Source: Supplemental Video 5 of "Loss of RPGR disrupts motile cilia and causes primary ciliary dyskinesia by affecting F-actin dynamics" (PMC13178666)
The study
The authors grow human airway multiciliated cells at an air-liquid interface, from patients with variants in the gene RPGR and from healthy donor cells in which RPGR is knocked out by CRISPR, and examine their cilia, ciliary beat and actin.

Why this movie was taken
It is a bead propulsion test, used as an in vitro readout of mucociliary clearance. Bright spots are fluorescent beads on the cultures; cilia and cells are not labelled as such. Four greyscale panels, left to right: control; RPGR KO; RPGR KO + 0.1 µM LatA (latrunculin A, an actin polymerization inhibitor); RPGR KO + 20 µM Y27632 (a ROCK inhibitor). In the experiment the text links to this movie, drugs were added from day 0 at the air-liquid interface and cilia were observed at week 4. Whether these are nasal or bronchial cells is not stated for this movie. No clock or scale bar is visible in the frames supplied; frame interval and pixel size are not given.

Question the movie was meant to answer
How do beads move over control, RPGR KO and drug-treated RPGR KO cultures, and does the movement differ between panels?

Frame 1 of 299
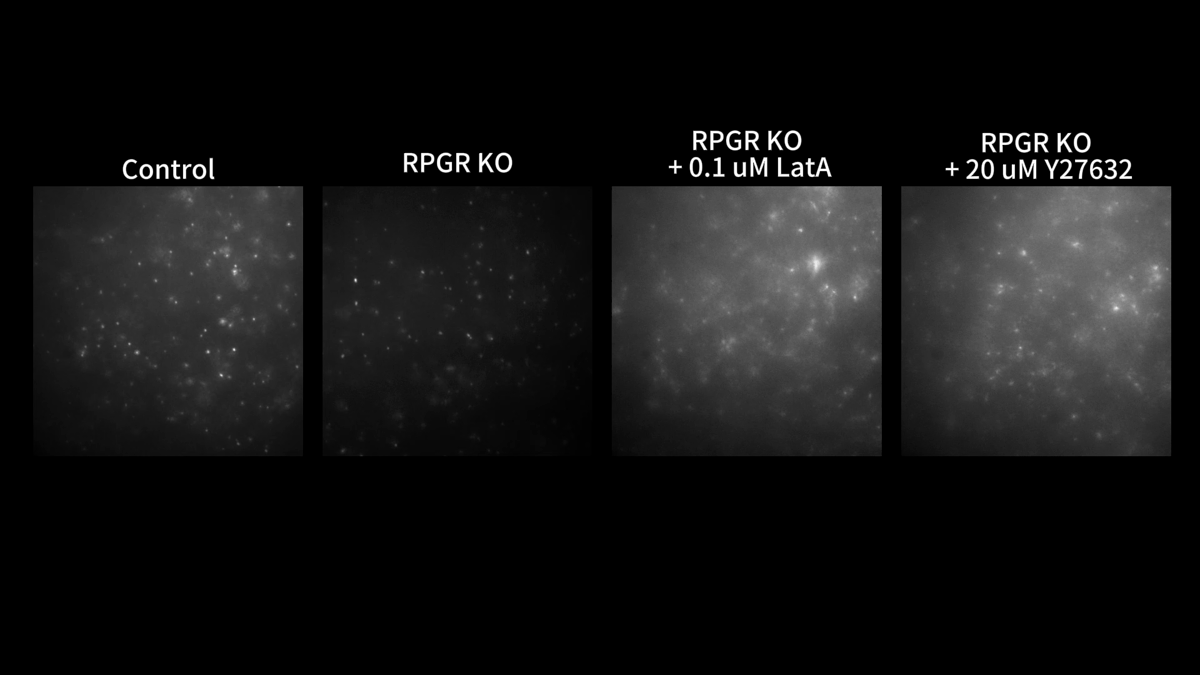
Each panel shows the surface of an airway epithelium whose multiciliated cells normally work as a pump. Each cell bears a large set of motile cilia, and axonemal dynein bends them in an asymmetric stroke that pushes the surface fluid and mucus along. Directed clearance needs enough cilia, a sound beat, and basal bodies aligned within and between cells. Apical actin matters here because, in other multiciliated cells, it supports basal body docking, spacing and orientation. RPGR is a ciliary-base protein, linked in other work to actin regulation. If its loss leaves actin abnormally assembled or contractile, blocking polymerization with latrunculin A, or ROCK with Y27632, might restore transport; that is the idea being tested.

The cilia are unseen, so the beads must report the flow they generate. At this instant all four cultures carry scattered beads. In control, sharp single beads lie among blurred ones and small clusters, so the beads probably sit at several heights, some perhaps held together by mucus. The stronger haze over both drug-treated cultures probably reflects out-of-focus beads or fluorescence in the surface layer, and is not evidence of better ciliation. One frame cannot separate carried beads from stuck ones, so transport in every culture is still unknown.

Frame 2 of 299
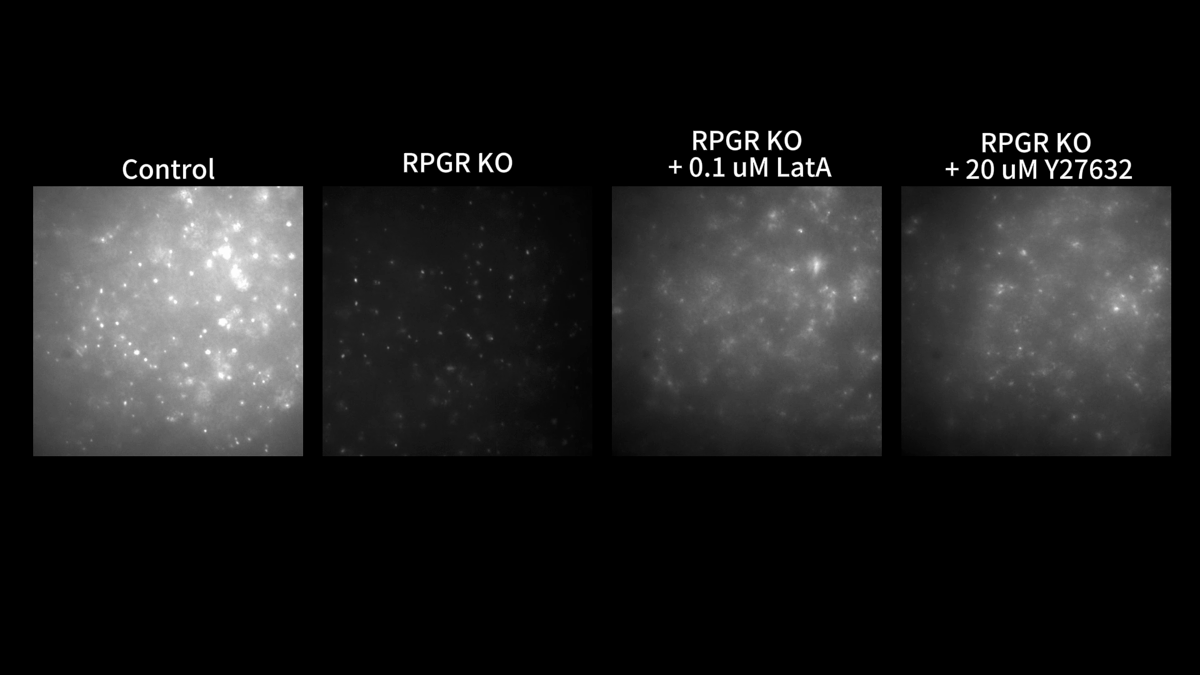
The control culture has not visibly carried its beads over this interval: nearly every sharp bead, close pair and cluster keeps its place, with only slight, inconsistent shifts in a few. Beads in the RPGR KO and both drug-treated cultures also hold their positions. This does not show that control cilia are idle. The interval is unknown and may be short compared with bead travel, or these beads may be held by mucus or in contact with the cell surface, where flow cannot easily sweep them away.

The whole control panel brightens at once, background included, so this is a change in illumination or display scaling, not ciliary activity. It reveals faint patches around several beads, probably clusters or defocused beads in the surface layer. It also corrects my first note: the stronger haze in the drug-treated cultures was not a stable difference, since control now looks haziest. No ranking of transport is possible yet.

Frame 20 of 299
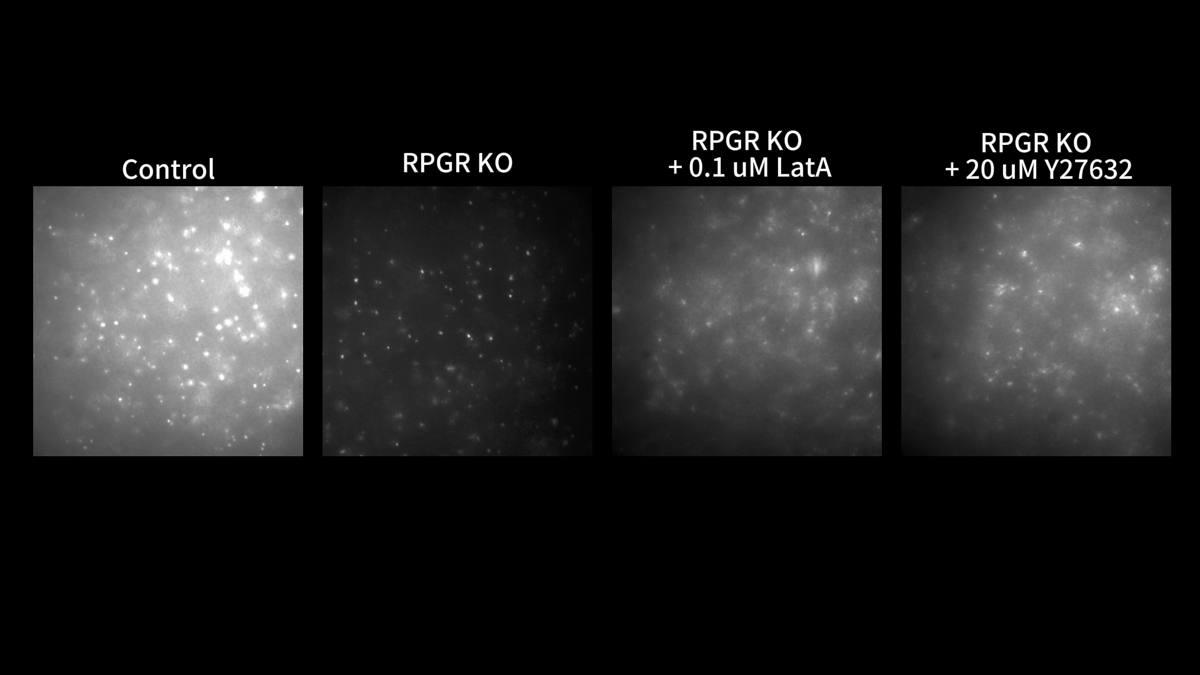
The control epithelium is now transporting beads along a shared path. A broad stream crosses the field from one edge, curves round a slower patch and fans out; its tracked beads move about two bead widths, all with the same general heading, while beads beyond the stream move less. The bright cluster shifts and spreads because its beads travel in this stream. Cilia-driven flow in the surface fluid is the probable cause; stage drift cannot make one region move and another lag. This weakens my earlier idea that control beads are mostly held by mucus or cells; the previous interval was probably too short.

The RPGR KO culture leaves its beads in place, with no common shift, so little net flow reaches them. Stuck beads, weak beating or poorly aligned beating could all explain this.

With LatA, the large cluster stays put, yet about a quarter of the tracked beads move by more than half a bead width, against almost none in the KO, and their mean shift has one direction. With Y27632, any shift is smaller and only just separable from the KO.

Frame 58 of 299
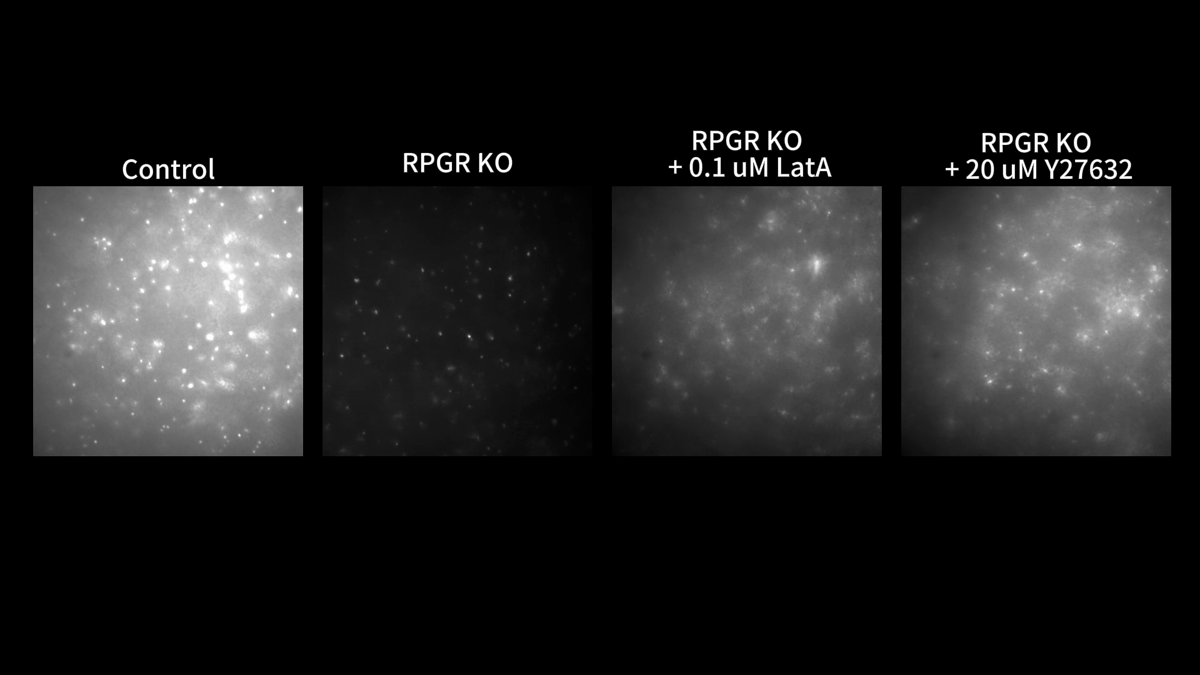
The control epithelium carries its beads steadily along the same curved stream. Beads in it travel about four bead widths over this interval, all with the same heading, and the elongated bright cluster separates into spots because neighbouring beads move at different speeds. Beads on the slower side of the field advance about one bead width. Flow driven by beating cilia is the likely cause.

The RPGR KO culture generates no visible net transport. Its bright beads, including widely separated singles, keep the same spacing, and the whole panel dims together, so fainter beads have not been cleared. Brief sampling is now a weaker explanation, but adhesion or trapping in mucus, absent or weak beating, and poorly aligned strokes that cancel out would all look like this.

With LatA and Y27632, the large clusters hold, but about half of the tracked beads creep by more than half a bead width, mostly in a common direction within each culture. This slow, ordered drift is absent in the untreated KO. With LatA, patches also sharpen and blur in place about once every six distinct images, as if rocked.

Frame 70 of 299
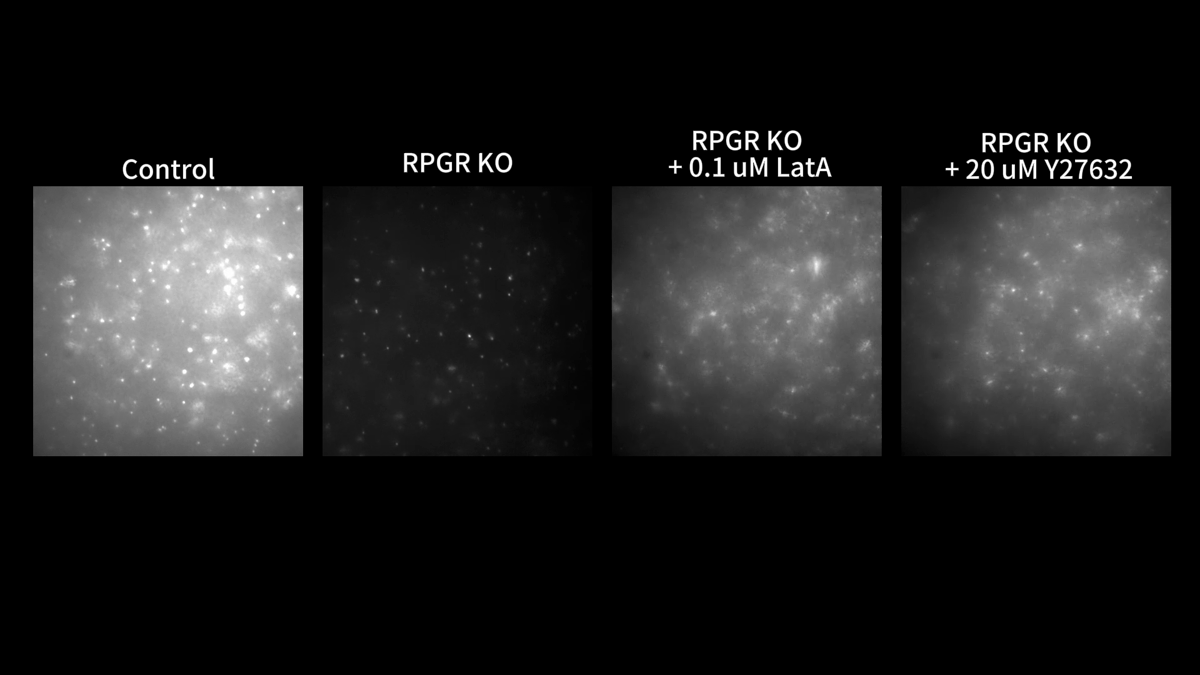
The control epithelium keeps its stream running through this short interval. Beads in it advance about one bead width, nearly all with the same heading, and the elongated cluster stretches as its members separate. Many singles outside the stream can be matched because they lie in slower fluid or are held, which explains why the field as a whole seems to change little.

The LatA-treated culture both agitates and slowly carries beads. Its large cluster and the patches around it stay put while small spots within them brighten and fade. One spot near the edge of the hazy region strengthens over several frames almost without moving, as a bead would on coming into focus. About a quarter of the tracked beads nevertheless move by more than half a bead width, far more than in the KO.

The Y27632 culture shifts too little over this interval for single beads to be separated from measurement error. The RPGR KO culture still holds its bright beads in place.

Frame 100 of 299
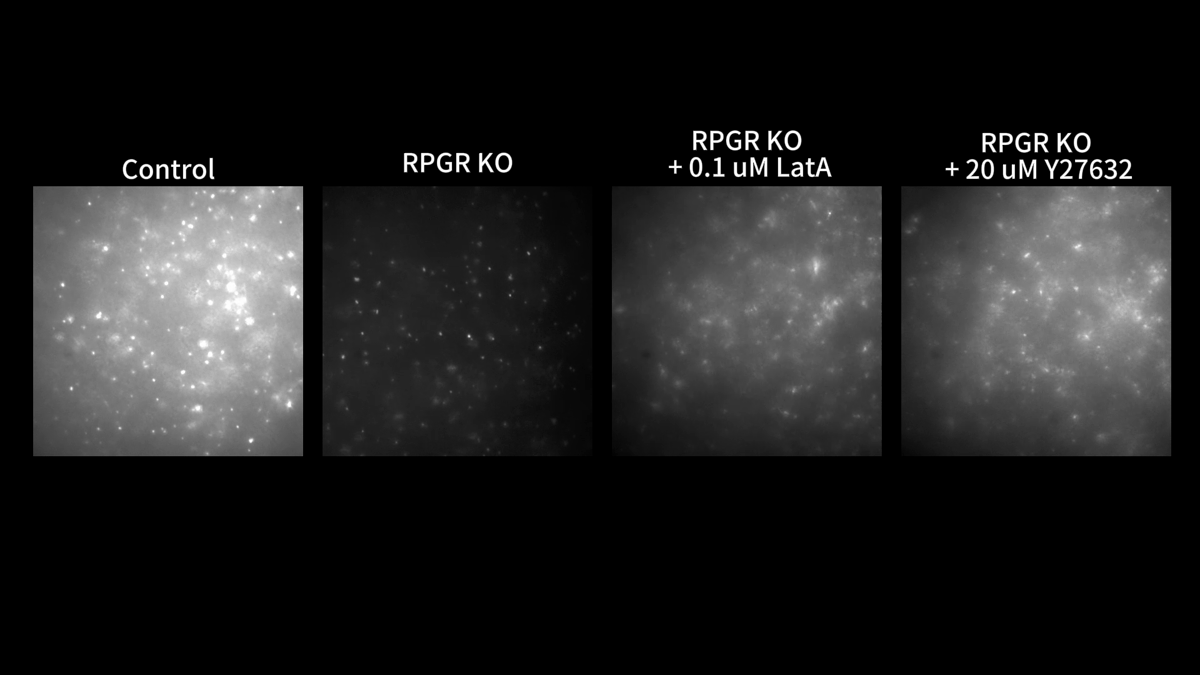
The control epithelium continues to carry beads in its curved stream, where they advance more than three bead widths, almost all with the same heading. Beads entering and leaving the dense region explain the repeated regrouping beside the elongated cluster and the singles that no longer match. The motion is gradual from image to image, so these beads are followed and not simply replaced between samples. Cilia-driven flow is the likely cause.

The RPGR KO culture still holds its widely spaced beads in place while the whole panel brightens slightly, so net transport remains absent.

With LatA, the large cluster stays anchored, but a bright spot in the neighbouring hazy region becomes a pair, fades and partly recovers while beads around it creep along a shared path. The flicker recurs about every six distinct images. Slow flow combined with rocking, probably from cilia below, fits better than shaking alone.

The Y27632 culture keeps its main patches, yet about a third of its beads drift by more than half a bead width in a common direction. Either inhibitor therefore permits slow transport, well short of control.

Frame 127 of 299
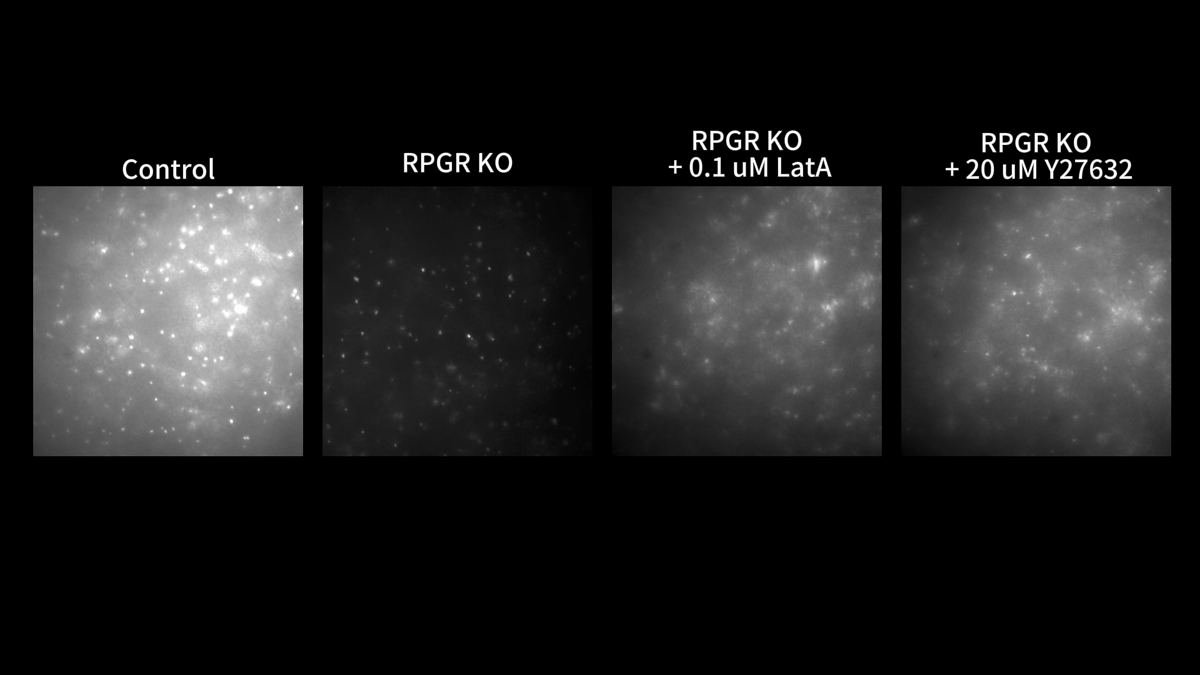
The LatA-treated culture slowly moves part of its surface layer along a path. Beads in the hazy region across from the anchored large cluster advance in one direction, while the cluster and several other spots stay, so this is not movement of the whole field. Some changes are local: the hazy patch gains bright spots and a sharp bead near the far edge fades, probably through changes in height. Flicker with a period near six distinct images continues, as rocking over beating cilia would produce. My "shaken in place" reading was therefore incomplete, although the drift remains slow.

The control epithelium carries beads in its stream by more than two bead widths, with a shared heading, and its bright cluster thins as its members separate. This is consistent with cilia-driven flow.

The RPGR KO culture holds the same widely spaced beads, so net transport there remains undetectable. With Y27632, the main patches persist while about a third of the beads creep by more than half a bead width, again mostly in one direction.

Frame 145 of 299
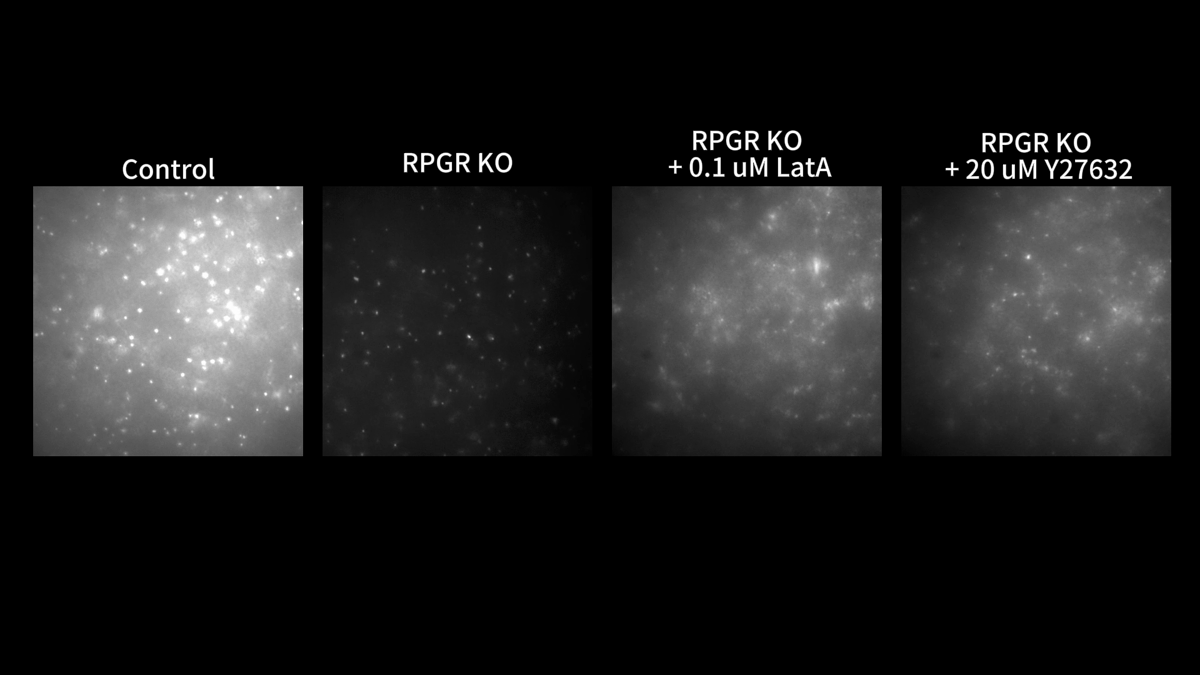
The Y27632-treated culture moves its beads slowly, with some anchored and others creeping. Its main spots, the curved chain of small beads and the hazy patches keep nearly the same arrangement over this short interval, but about a fifth of the beads advance by more than half a bead width and the mean shift has a single direction. An elongated bright spot, probably two touching beads, changes shape in place as if turning. Mucus or attachment to the cell surface may slow the beads without fully tethering them. The late dimming affects the whole panel and is not bead clearance.

The control epithelium carries beads about two bead widths along its stream while peripheral beads lag. Its bright cluster separates further, as expected if neighbouring beads ride flow of unequal speed.

The RPGR KO culture retains its bead pattern. With LatA, the large cluster remains anchored and nearby patches change texture, while about a fifth of its beads creep in a shared direction. Both inhibitors thus differ from the untreated KO, though neither approaches control.

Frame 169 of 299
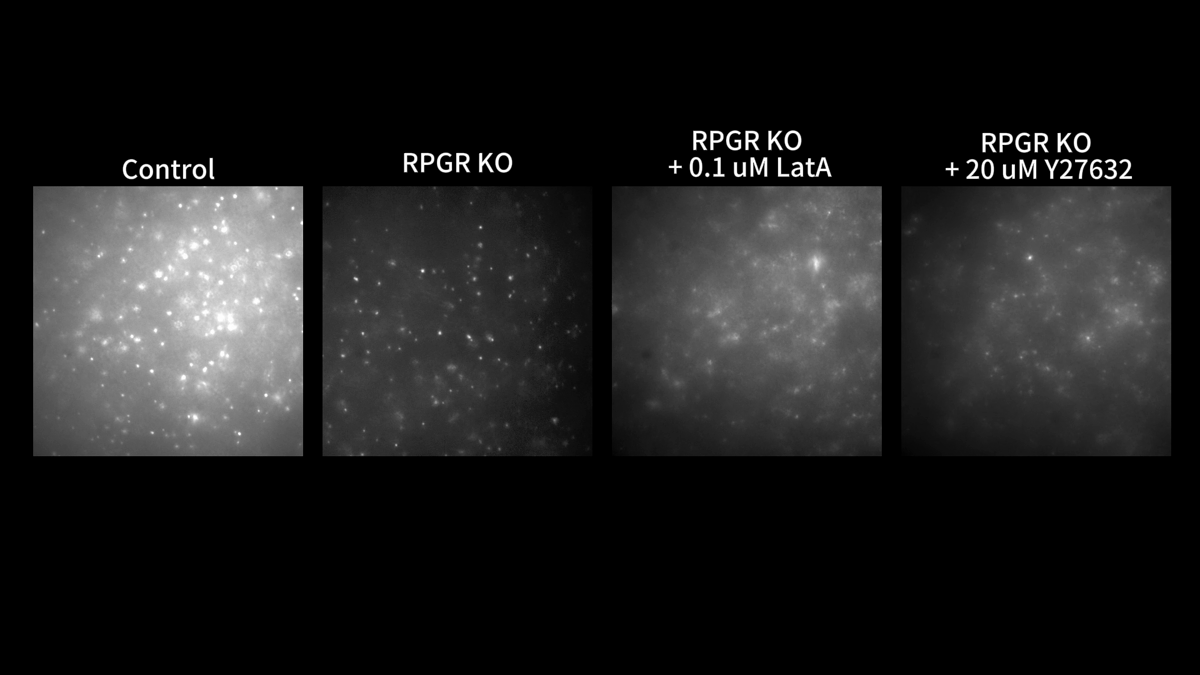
The RPGR KO culture holds its beads still at every height that can be seen. As the whole panel brightens, which is a change in illumination or scaling, the sharp singles, the paired beads and the blurred, out-of-focus patches all keep the same spacing. Loosely suspended beads would be expected to drift at least slightly, so many are probably held in an immobile mucus layer or on the cell surface. Lack of transport is therefore clear, but its cause is not: absent, weak or misaligned beating could each fail to move such a layer, and tethering could also hide some beating.

The control epithelium carries beads more than two bead widths along its stream, while lower and peripheral beads advance less, so cilia-driven flow is strong but uneven.

With LatA, hazy patches regroup around the anchored large cluster and about a quarter of the beads creep in a common direction, with in-place flicker superimposed. With Y27632, the main spots persist while a similar fraction creeps. Both show slow directed drift that the untreated KO lacks.

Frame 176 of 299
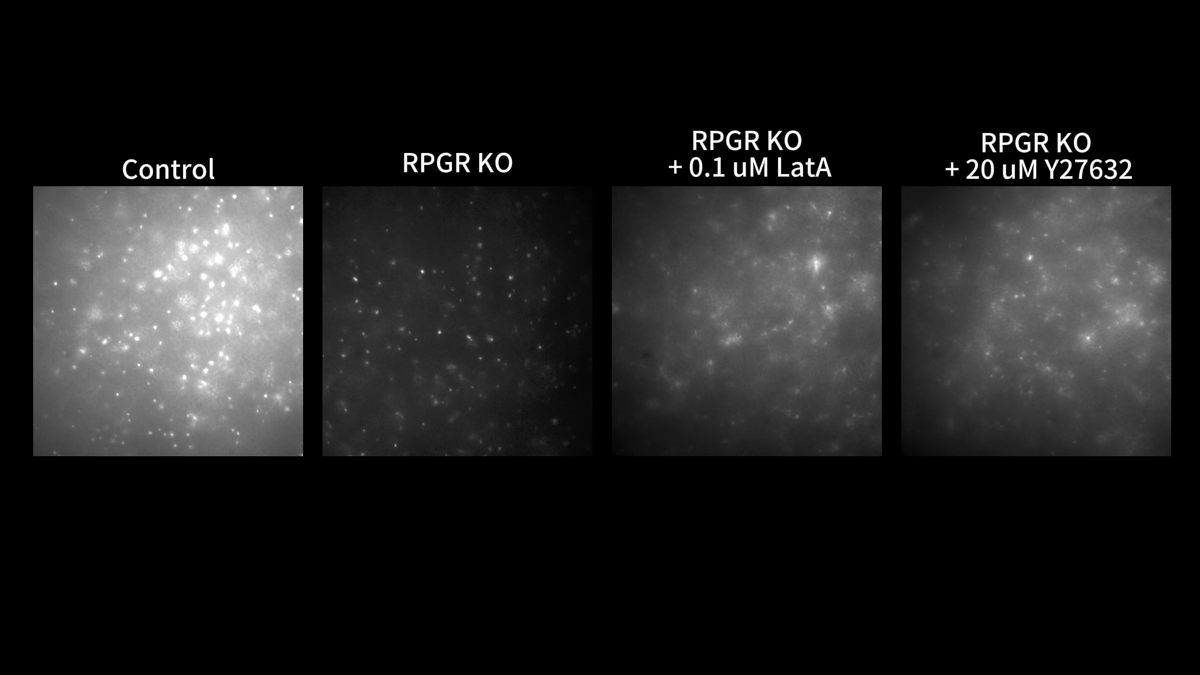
The control epithelium keeps its stream moving even over these few images: beads in it advance about two-thirds of a bead width, mostly with the same heading, while many beads outside it keep their groupings. Flow is therefore regional, consistent with cilia that drive some areas harder than others.

The Y27632-treated culture moves too little in this interval for transport to be judged. Its brightest bead or bead pair, the short bead chain and the patches around them hold their spacing while the whole panel brightens, which is a change in illumination or scaling and not bead arrival. Any slow creep would be a small fraction of a bead width here, so stillness does not show a tethered layer. The fading of small spots I mentioned last time may partly have been this brightness variation.

The RPGR KO culture holds the same bead pattern as its panel dims. With LatA, the large cluster stays anchored while nearby patches change texture and some small spots fade; somewhat more beads shift than in the KO, consistent with agitation plus slow drift.

